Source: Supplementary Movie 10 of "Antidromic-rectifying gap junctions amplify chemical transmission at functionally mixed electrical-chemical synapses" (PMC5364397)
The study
The authors record from the AVA premotor interneurons and the A-type motor neurons they contact through both chemical synapses and gap junctions, disrupt either kind of synapse genetically, and test neuron signalling and the worm's escape from touch.

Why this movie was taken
It is one of a set of touch tests on wild-type and altered worms. This worm has RNAi knockdown of unc-9, which encodes a gap junction protein (innexin), only in A-type motor neurons (unc-4 promoter). In the assay, L4 worms are touched on the head with a platinum wire and the dorsoventral tail swings made while moving backward are counted. The view is a single greyscale transmitted-light panel of a worm on an agar surface; no fluorescent marker is shown. The frames carry no clock or scale bar, the frame interval is not stated, and many of the file's frames are repeats.

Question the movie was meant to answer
How does a worm with unc-9 knocked down in A-type motor neurons move before and after a touch to the head?

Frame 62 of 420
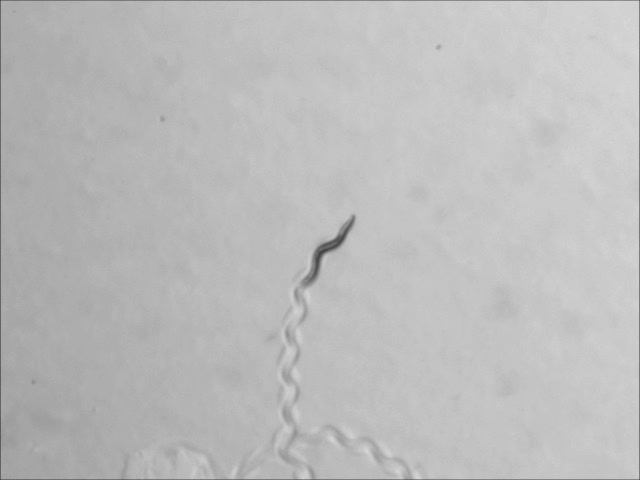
The worm crawls by passing bends along its body: cholinergic motor neurons contract muscle on one side while GABAergic neurons relax the opposite side. From other work, B-type motor neurons, helped by AVB, drive forward crawling, whereas AVA and the A-type motor neurons drive backward crawling. Gentle head touch normally excites touch receptor neurons, whose signals favour AVA over AVB, so the worm reverses. AVA contacts A-type neurons through both chemical synapses and gap junctions, with UNC-7 mainly on the AVA side and UNC-9 on the motor neuron side. Knocking down unc-9 in unc-4-expressing cells should weaken that electrical coupling while leaving acetylcholine release from AVA possible; the test is whether a touched worm can still start and sustain a reversal.

Here the worm has not yet been touched, as no wire is in view. Its body holds shallow alternating bends, so dorsal and ventral muscles are being contracted in turn along its length. A regular wavy groove in the agar joins its rear end, evidence that it has recently propagated coordinated waves over several body lengths. The leading tip is therefore probably the head and the worm is probably crawling forward, though one still frame cannot prove direction.

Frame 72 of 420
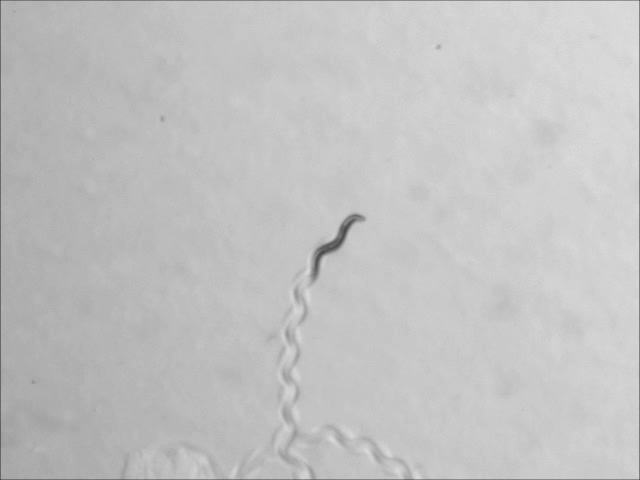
The worm is crawling forward, which supports the earlier reading that the leading tip is the head. Muscles on one side of the head and neck have contracted to turn the nearly straight front end into a fresh hooked bend, while the tail has moved up along the path and left more groove behind it. The mid-body bends stay almost fixed on the agar as the body slides through them, so each bend is shifting tailward relative to the body, which is what pushes the worm ahead.

In other work, head motor circuits start such bends, and B-type motor neurons pass them back, partly by sensing bending of the segment in front. Those neurons lie largely outside the unc-4-targeted set, so the knockdown probably leaves this forward circuit working. No wire is in view yet, so the AVA to A-type pathway is still untested.

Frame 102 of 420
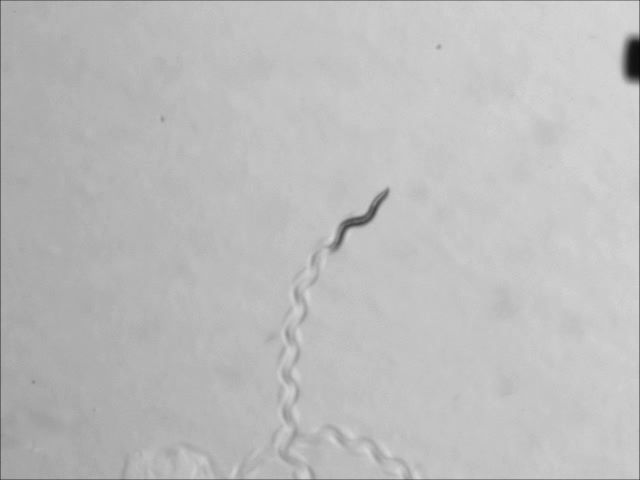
The worm is still in its forward state. The head swung from the earlier hook across to the opposite side, then extended along the new heading, while the body advanced about 0.4 of its length. Head muscles on the two sides are therefore still being contracted in alternation, and the body follows each new bend through almost the same path.

In other work, coupling between AVA and A-type neurons also restrains the backward circuit while the worm is at rest or moving forward (PMC5780044), and innexin mutants lacking it kink instead of crawling smoothly (PMC2694797). This worm shows no kink or spontaneous reversal here, so its forward bias seems intact, perhaps because the knockdown is partial.

A blunt, out-of-focus object, probably the wire, has entered about three body lengths from the head. It has not touched the worm, so the escape pathway remains untested, but this steady crawling gives a baseline for judging any later reversal.

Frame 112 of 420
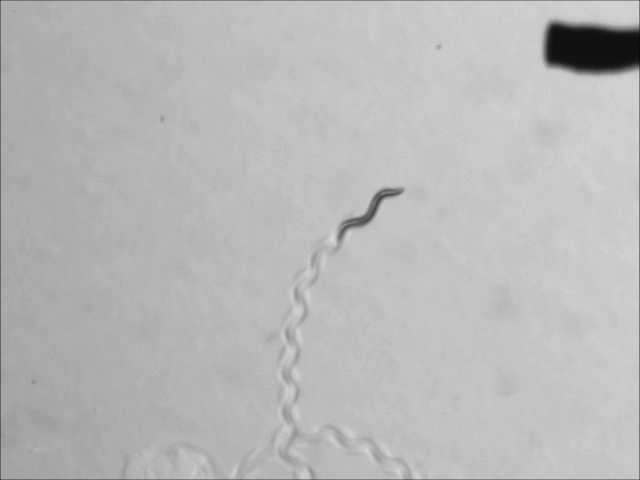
The worm is still crawling forward and has started the next half-cycle of its wave. Muscles on one side of the head and neck have shortened to bend the previously extended front end sharply aside, while the mid-body bends keep their places on the agar and the tail slides a little further up the track. Head and tail have both advanced by only about a tenth to a fifth of a body length, so this is one head swing rather than a change of direction.

The wire has moved closer but is still over two body lengths from the head. The head bend is therefore probably part of the normal alternation rather than a response to touch. Gentle-touch neurons need mechanical deformation of the body wall, so they have probably not yet been driven, and the AVA to A-type pathway has not been challenged. The continued forward crawl also gives no sign that the knockdown is releasing spontaneous reversals.

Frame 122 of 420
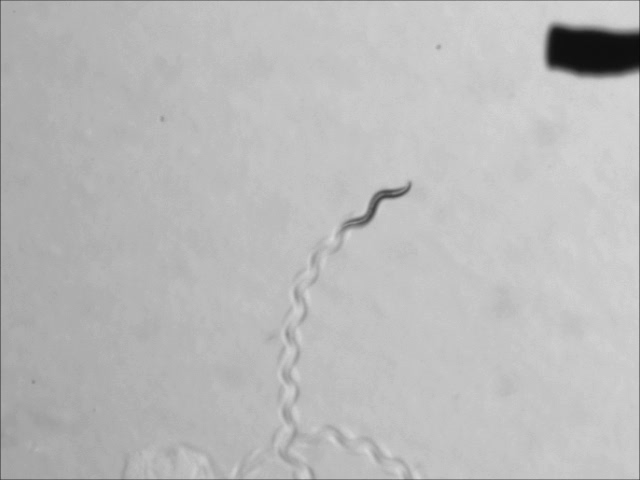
The worm is still crawling forward, and its head motor system has switched sides again. Muscles on the side opposite the last head swing have now shortened, curling just the tip of the head the other way. The previous bend has held its place on the agar while the head slid past it, so it now lies farther back along the neck. The tail has followed, straightening out of its last bend as it advanced between a tenth and a fifth of a body length. Each new head bend is therefore still being handed tailward.

Because the curl is confined to the tip, it probably reflects head motor neurons in the nerve ring, such as the RMD and SMD classes, which lie outside the unc-4-targeted A-type set. It could be a brief foraging flick or the start of the next body bend.

The wire has hardly moved and remains nearly two body lengths away, so this is not a touch response, and AVA's drive to the A-type neurons is still untested.

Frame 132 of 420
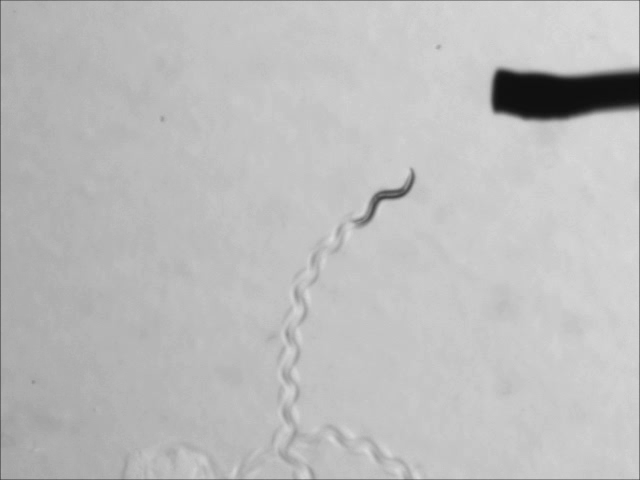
The worm is still crawling forward, and the curl at its head tip has become a full body bend. That settles the earlier question: it was the start of the next half-wave rather than a brief foraging flick. Muscles on the same side have now shortened farther back, so the head and neck form a deep hook, while the bend behind it holds its place on the agar and the tail slides about 0.15 body length up the track. This spread probably reflects the handover from head motor neurons to the first B-type neurons, whose local bend sensing recruits the next segment.

The wire has closed to a little over one body length from the head, but still has not touched it. The hook continues a bend that began earlier, so it is probably not avoidance. The worm shows no pause or backing, and AVA's route to the A-type neurons remains untested.

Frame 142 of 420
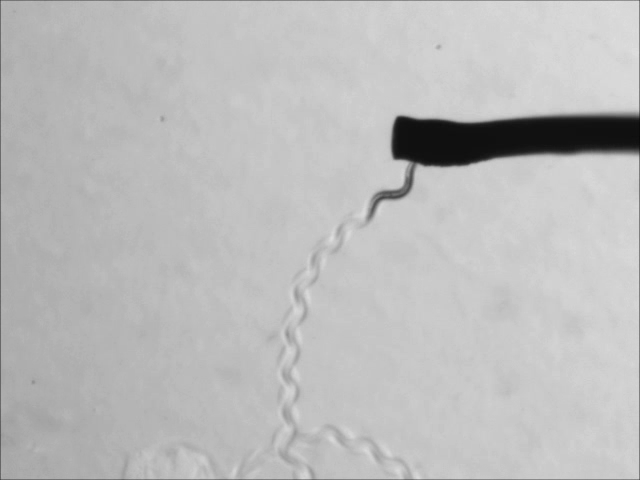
The worm is probably receiving its head touch now, so its mechanosensory neurons are being challenged while its muscles are still in the forward state. The wire has come down over the head, its edge is sharper and so nearer the agar plane, and the head tip is hidden beneath it; actual contact is likely but cannot be seen. The tail has moved another 0.15 body length or so up the track, and the mid-body bends still hold their places, so no reversal has begun. The visible neck has straightened out of its hook, as expected when the head bend passes back and the front end extends, so this needs no touch response.

In other work, touch at the nose excites ASH, FLP and OLQ, while touch farther back on the head and anterior body excites ALM and AVM through MEC-4 channels. Both routes reach AVA, so whether weakly coupled A-type neurons can now turn its activity into backward waves is the next question.

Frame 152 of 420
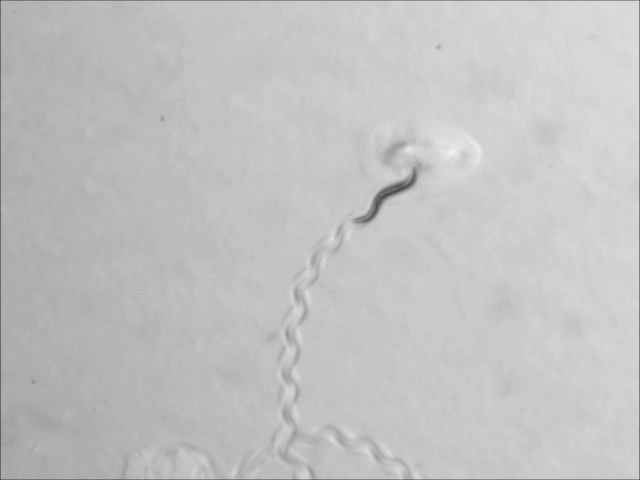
The worm has been touched and has probably begun to back away, so AVA's output can still reach the body muscles to some degree. The lifted wire left a dent in the agar right at the head, strong evidence that it pressed there. The tail, which had been advancing, has slid back about 0.15 body length into the old groove, and the head tip now lies at the edge of the dent.

The tail has formed a new bend while the front bends have flattened. That fits tail muscles being contracted to start a backward wave, which in other work A-type motor neurons drive from the rear. The remaining drive probably comes from acetylcholine released by AVA, plus any UNC-9 that escaped the knockdown.

The push or lift of the wire could also have shifted the worm passively, though the new tail bend favours an active response. One short backward step does not yet show a sustained reversal with repeated tail swings.

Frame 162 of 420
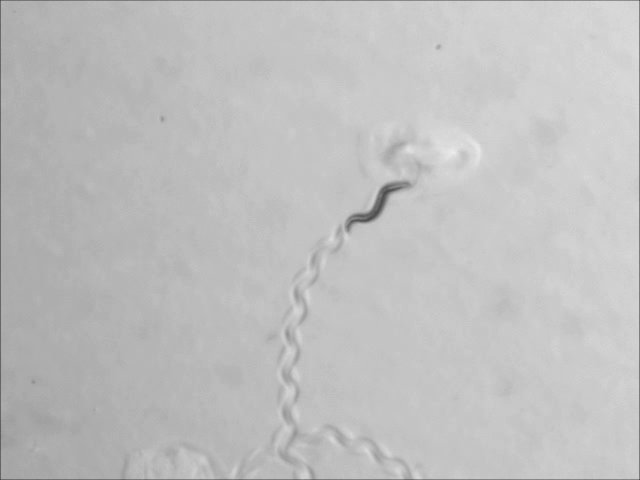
The worm is now actively reversing: with no wire in view, it has slid tail-first by a further 0.2 body length or so, leaving its head clear of the dent. This largely removes the earlier doubt about passive displacement. The two mid-body bends have stayed nearly in place on the agar, so relative to the body they have shifted headward, the opposite of the forward wave.

The tail muscles have switched sides, forming a new bend opposite to the last one as the tail tip re-enters the old groove. That is the first clear alternation of the tail while backing. In other work, A-type motor neurons generate such waves from the rear under AVA's drive, so these neurons are probably still being recruited despite the knockdown, through acetylcholine and any remaining gap junctions. The bends are deeper than just after the touch, but within the range seen during forward crawling. Whether the reversal lasts for many swings or fades early remains to be seen, and that is where weakened coupling might show.

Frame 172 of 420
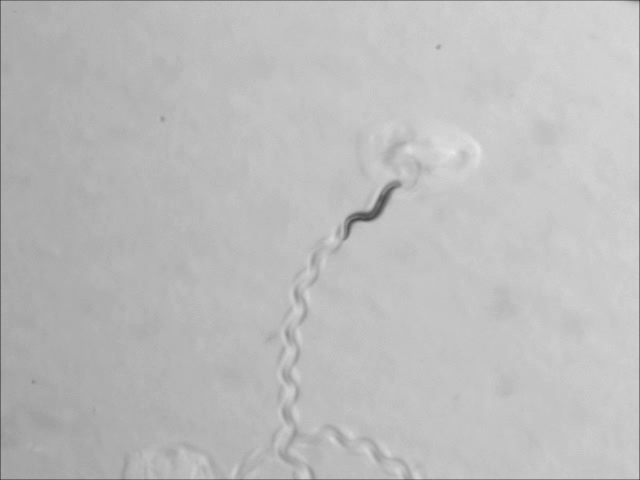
The worm is still reversing, and its tail bend is now travelling headward. The bend the tail had just made has held its place on the agar while the body slid backward through it, so it now lies farther forward along the body. The tail tip has extended past it, straightening and angling slightly the other way along the old groove. That may be the start of the next swing, but it is too shallow to count as one yet. At the front, the head has been drawn into the path of the neck, leaving its sideways bend only near the tip.

This headward passage suggests that successive A-type motor neurons are still being recruited from the rear, not just those at the tail. The worm backed only about 0.1 body length, little more than half of its last step. That could hint at drive falling after a strong start, but one small step cannot distinguish this from normal variation or uneven frame timing.

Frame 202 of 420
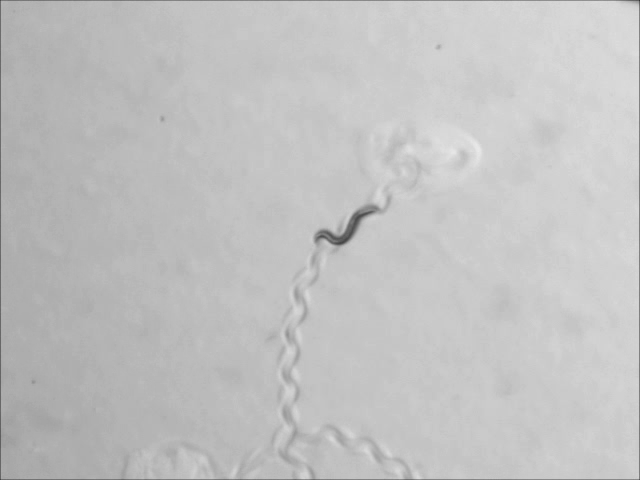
The worm is sustaining its reversal, with two more alternating tail bends. The slight tail angle seen earlier was the start of a swing: muscles on that side shortened into a deep hook, and the body then slid back through this bend, which held its place on the agar and now lies toward the rear. The tail extended sideways across the old groove and has now curled the opposite way. New bends are therefore still starting at the rear and passing headward. The front end also bent to one side and then the other as the body drew back.

The worm backed about 0.35 body length in three nearly equal steps, each close to the previous one, and its bends deepened. Drive is therefore not fading further, although the pace is only about the same as its forward crawl before the touch. From other work, A-type motor neurons can themselves generate rhythm while AVA raises their activity (PMC5780044); here acetylcholine from AVA, plus any remaining UNC-9, is probably enough to keep them cycling. A reduced response could still appear as an early stop or fewer total swings than in wild type, neither of which can be judged yet.

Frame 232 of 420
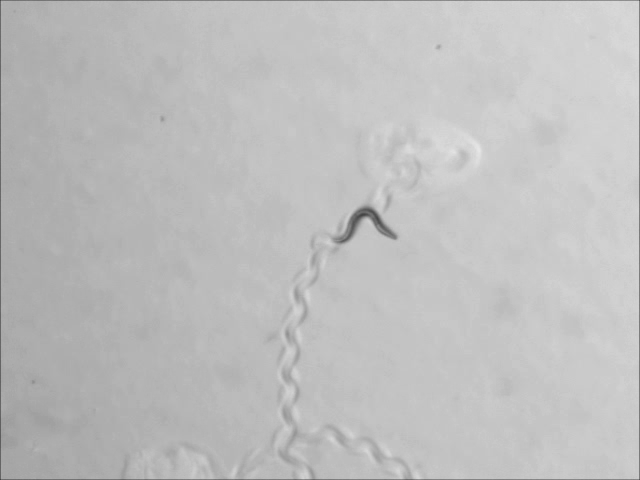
The worm has ended its reversal and returned to forward crawling on a new heading. The tail made a last small push down the groove as the head tip began to curl sideways. The curl then deepened and the head extended about a right angle away from its old course. The tail moved out of its rear hook, leaving that bend imprinted in the agar, and the mid-body bends stayed in place as the body slid headward by roughly a third of its length.

In other work, reversals often end in such a turn, with SMD and RIV neurons bending the head (PMC3614513) while drive shifts from AVA to AVB and B-type neurons. These lie largely outside the unc-4 set, so they probably still work here.

The reversal covered only about three quarters of a body length, with about four tail bends. The wild-type worm in a companion movie backed about 2.2 body lengths with at least six. The shorter reversal therefore fits a cost of losing AVA to A-type coupling; other work suggests that A-type neurons feed current back through these junctions to strengthen AVA's chemical drive and prolong backing (PMC5780044). Ordinary variation could also explain the difference, since this compares single worms.

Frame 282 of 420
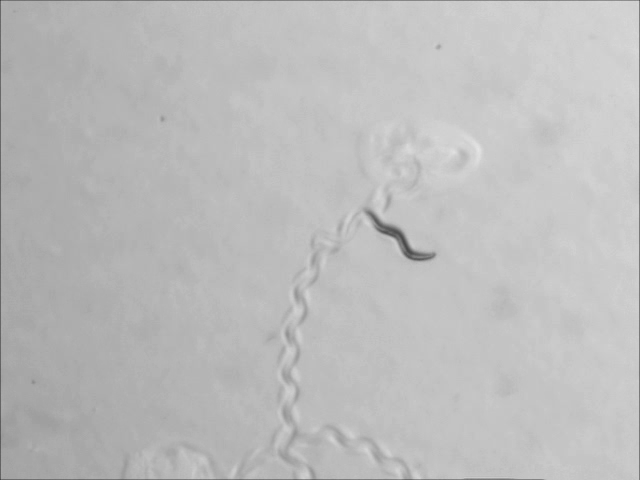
The worm is sustaining forward crawling on its escape heading, so the switch out of reversal has held. The deep bend made during the turn stayed in place on the agar while the body slid through it, and it has passed from mid-body to the tail tip. The head meanwhile curled to one side and then the other, leaving new, shallower bends along the front and middle of the body. Head motor neurons are probably starting these bends and B-type neurons passing them tailward, with AVB drive again outweighing AVA. This repeats the pre-touch pattern, with no kink or relapse into backing, so the brief reversal probably does not reflect a general failure of muscle or of wave-making.

The worm advanced about half a body length, averaging 0.1 body length per new image against about 0.13 before touch. Forward drive may therefore be slightly weaker after the turn, if the images are evenly spaced in time. A dark edge, probably the returning wire, has appeared more than two body lengths away, too far to be touching the worm.

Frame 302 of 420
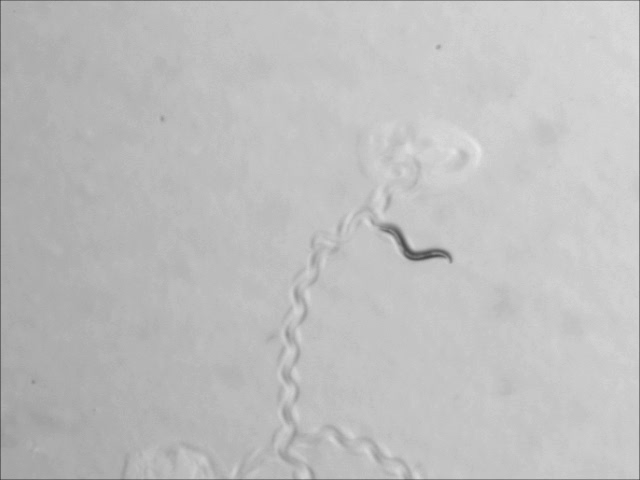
The worm is still crawling forward, and its head motor system has begun another half-wave. The head first extended along its existing bend, then muscles on the opposite side shortened and hooked the tip over. The bend that lay just behind the head has stayed put on the agar while the body slid through it, so it now sits near mid-body. The tail has left the groove of its reversal and is laying a fresh track. This tailward handover fits continued B-type drive under AVB.

The worm advanced about 0.25 body length, mostly in the later part of the interval, when the step was as large as the biggest ones before touch. That suggests the slower crawling after the turn was temporary, though the real time between images is not stated.

The dark edge, probably the wire, is gone without reaching the worm, so AVA's route to the A-type neurons has not been challenged again. The lack of spontaneous backing gives no sign of its release by the knockdown.

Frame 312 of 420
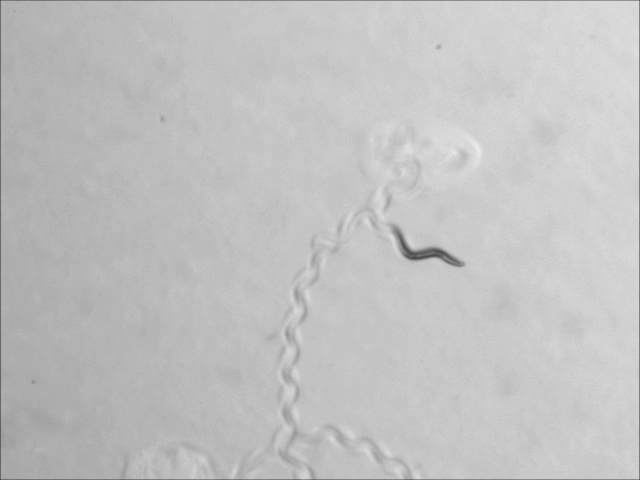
The worm is still crawling forward, and its latest head hook has become a travelling body bend. The head has extended out of the hook along a new heading, while the bend now lies behind the neck, close to where it formed on the agar. The mid-body bend has also held its place as the body slid through it, and the tail has left its last curve. Each segment is therefore still taking over the bend of the one in front, as expected if B-type neurons relay it.

The worm advanced a little over 0.1 body length, similar to several steps before touch. This further weakens the idea of a lasting slowdown. The forward motor system thus appears to have recovered well from the brief reversal. Any cost of the unc-9 knockdown is more likely to lie in how long backing lasts, but one worm cannot show that. No wire is in view, so AVA's route to the A-type neurons is not being tested again.

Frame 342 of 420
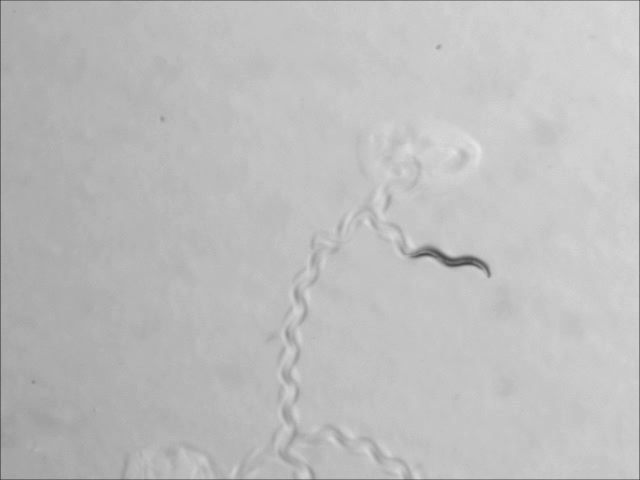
The worm is sustaining its forward run, and its head motor system has completed nearly another full cycle. Muscles on one side of the head first levelled the angled tip into a slight bend. Muscles on the other side then shortened, curling the tip and deepening it into a hook that took in the neck as the head advanced.

The bend that lay near mid-body has kept its place on the agar and now reaches the tail tip, while the first head bend has passed back towards mid-body. This complete head-to-tail handover suggests that B-type neurons are being recruited along the whole body, while the A-type neurons remain too weakly driven to oppose them.

The worm advanced 0.3 to 0.4 body length over three times the previous interval, so its pace has changed little. It shows no relapse into backing. That fits full recovery of forward drive, but says nothing new about AVA's coupling to A-type neurons, because no second touch has come.

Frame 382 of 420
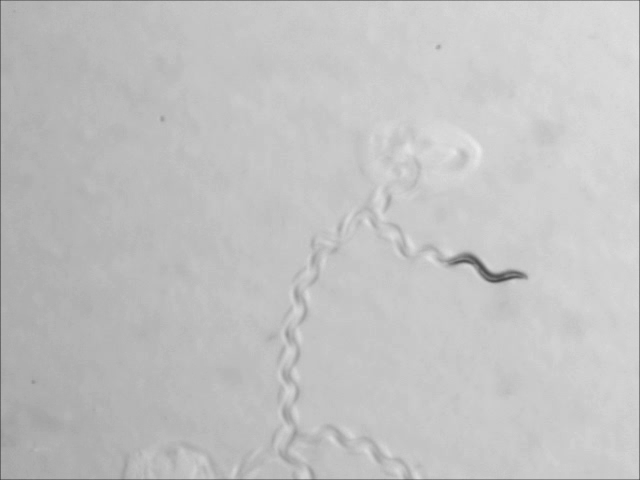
The worm keeps crawling forward, its head motor system having swung from one side to the other and begun to swing back. The hooked head first extended, then muscles on the opposite side shortened and curled it over. The head has now lengthened out of that curl, and its tip tilts slightly the other way, probably the start of the next half-wave.

The bend behind the old hook has stayed in place on the agar and now lies in the rear third of the body, while the former mid-body bend has reached the tail. Head and tail both advanced about 0.4 body length, so the worm neither stretched nor stalled, and its average pace is close to before.

In other work, unc-4 is also active in SAB neurons, which innervate head muscle, so the knockdown may reach them too; these regular swings show no obvious cost. The short reversal remains the only possible deficit, and the worm has not been touched again.

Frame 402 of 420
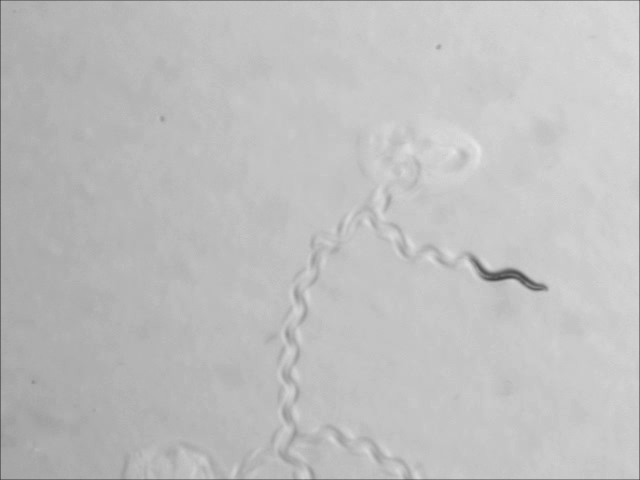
The worm is still in its forward state, and the slight head tilt has grown into a bend, confirming that it was the start of the next half-wave. Muscles on that side shortened through the head and neck, angling the front end across the old heading. As the worm advanced, that new bend stayed near where it formed and now lies in the front half of the body, while the head tip has begun to level out the other way. The two older bends also held their places on the agar, one now lying in the rear third and the other just leaving the tail. B-type neurons are therefore probably still relaying each bend tailward.

Head and tail advanced about a quarter of a body length in two nearly equal steps, matching the recent pace. The head bend is shallower than earlier hooks, so the track is straighter, probably ordinary steering variation. With no second touch or spontaneous backing, this adds nothing about AVA's coupling to A-type neurons beyond the one brief reversal.

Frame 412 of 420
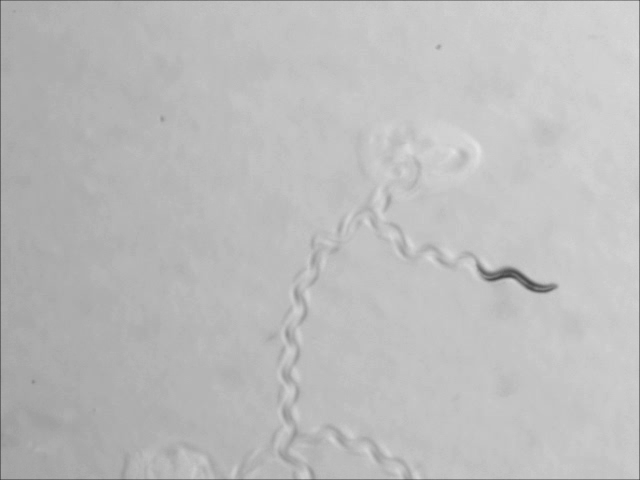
The worm is still crawling forward, and its head motor system has switched sides again: the front end that was levelling out has now curved the opposite way, as muscles on that side shortened through the head and neck. The bend in the front half of the body has held its place on the agar and now lies near mid-body, while the bend from the rear third is reaching the tail, which has slid out of the older one and left it as groove. Head and tail both advanced a little over 0.1 body length, so the pace is unchanged.

Forward drive from AVB and B-type neurons has probably remained dominant since the turn. Near the end of the movie, the worm has shown one touch-evoked reversal of about four tail bends, then a lasting forward run. AVA can therefore probably still recruit A-type neurons despite the knockdown; whether weakened coupling shortened that reversal needs wild-type counts.

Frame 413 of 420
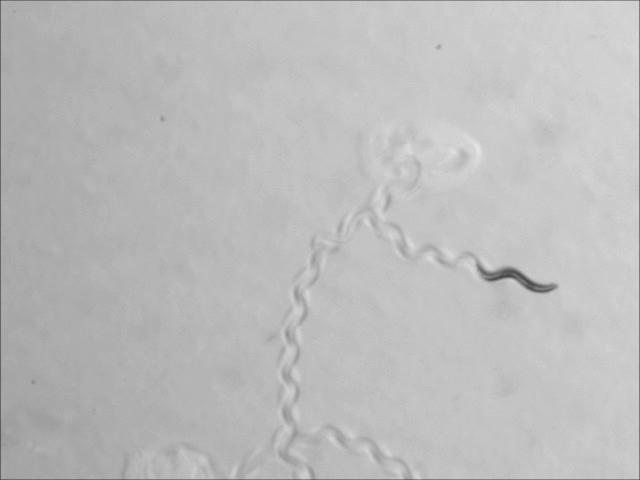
The worm did not visibly change over this single frame: its head, tail and every body bend lie where they were, and the groove behind it is unaltered. Because many of the file's frames are repeats, this is most likely a copy of the same moment rather than a pause in crawling, so it gives no evidence that AVB and B-type drive has faltered or that AVA has begun to take over. The held posture, with alternating bends from head to tail, is simply one phase of the forward wave already described. No wire is in view, so the coupling between AVA and the A-type motor neurons is not being tested, and the reading of one brief touch-evoked reversal followed by a lasting forward run stands.

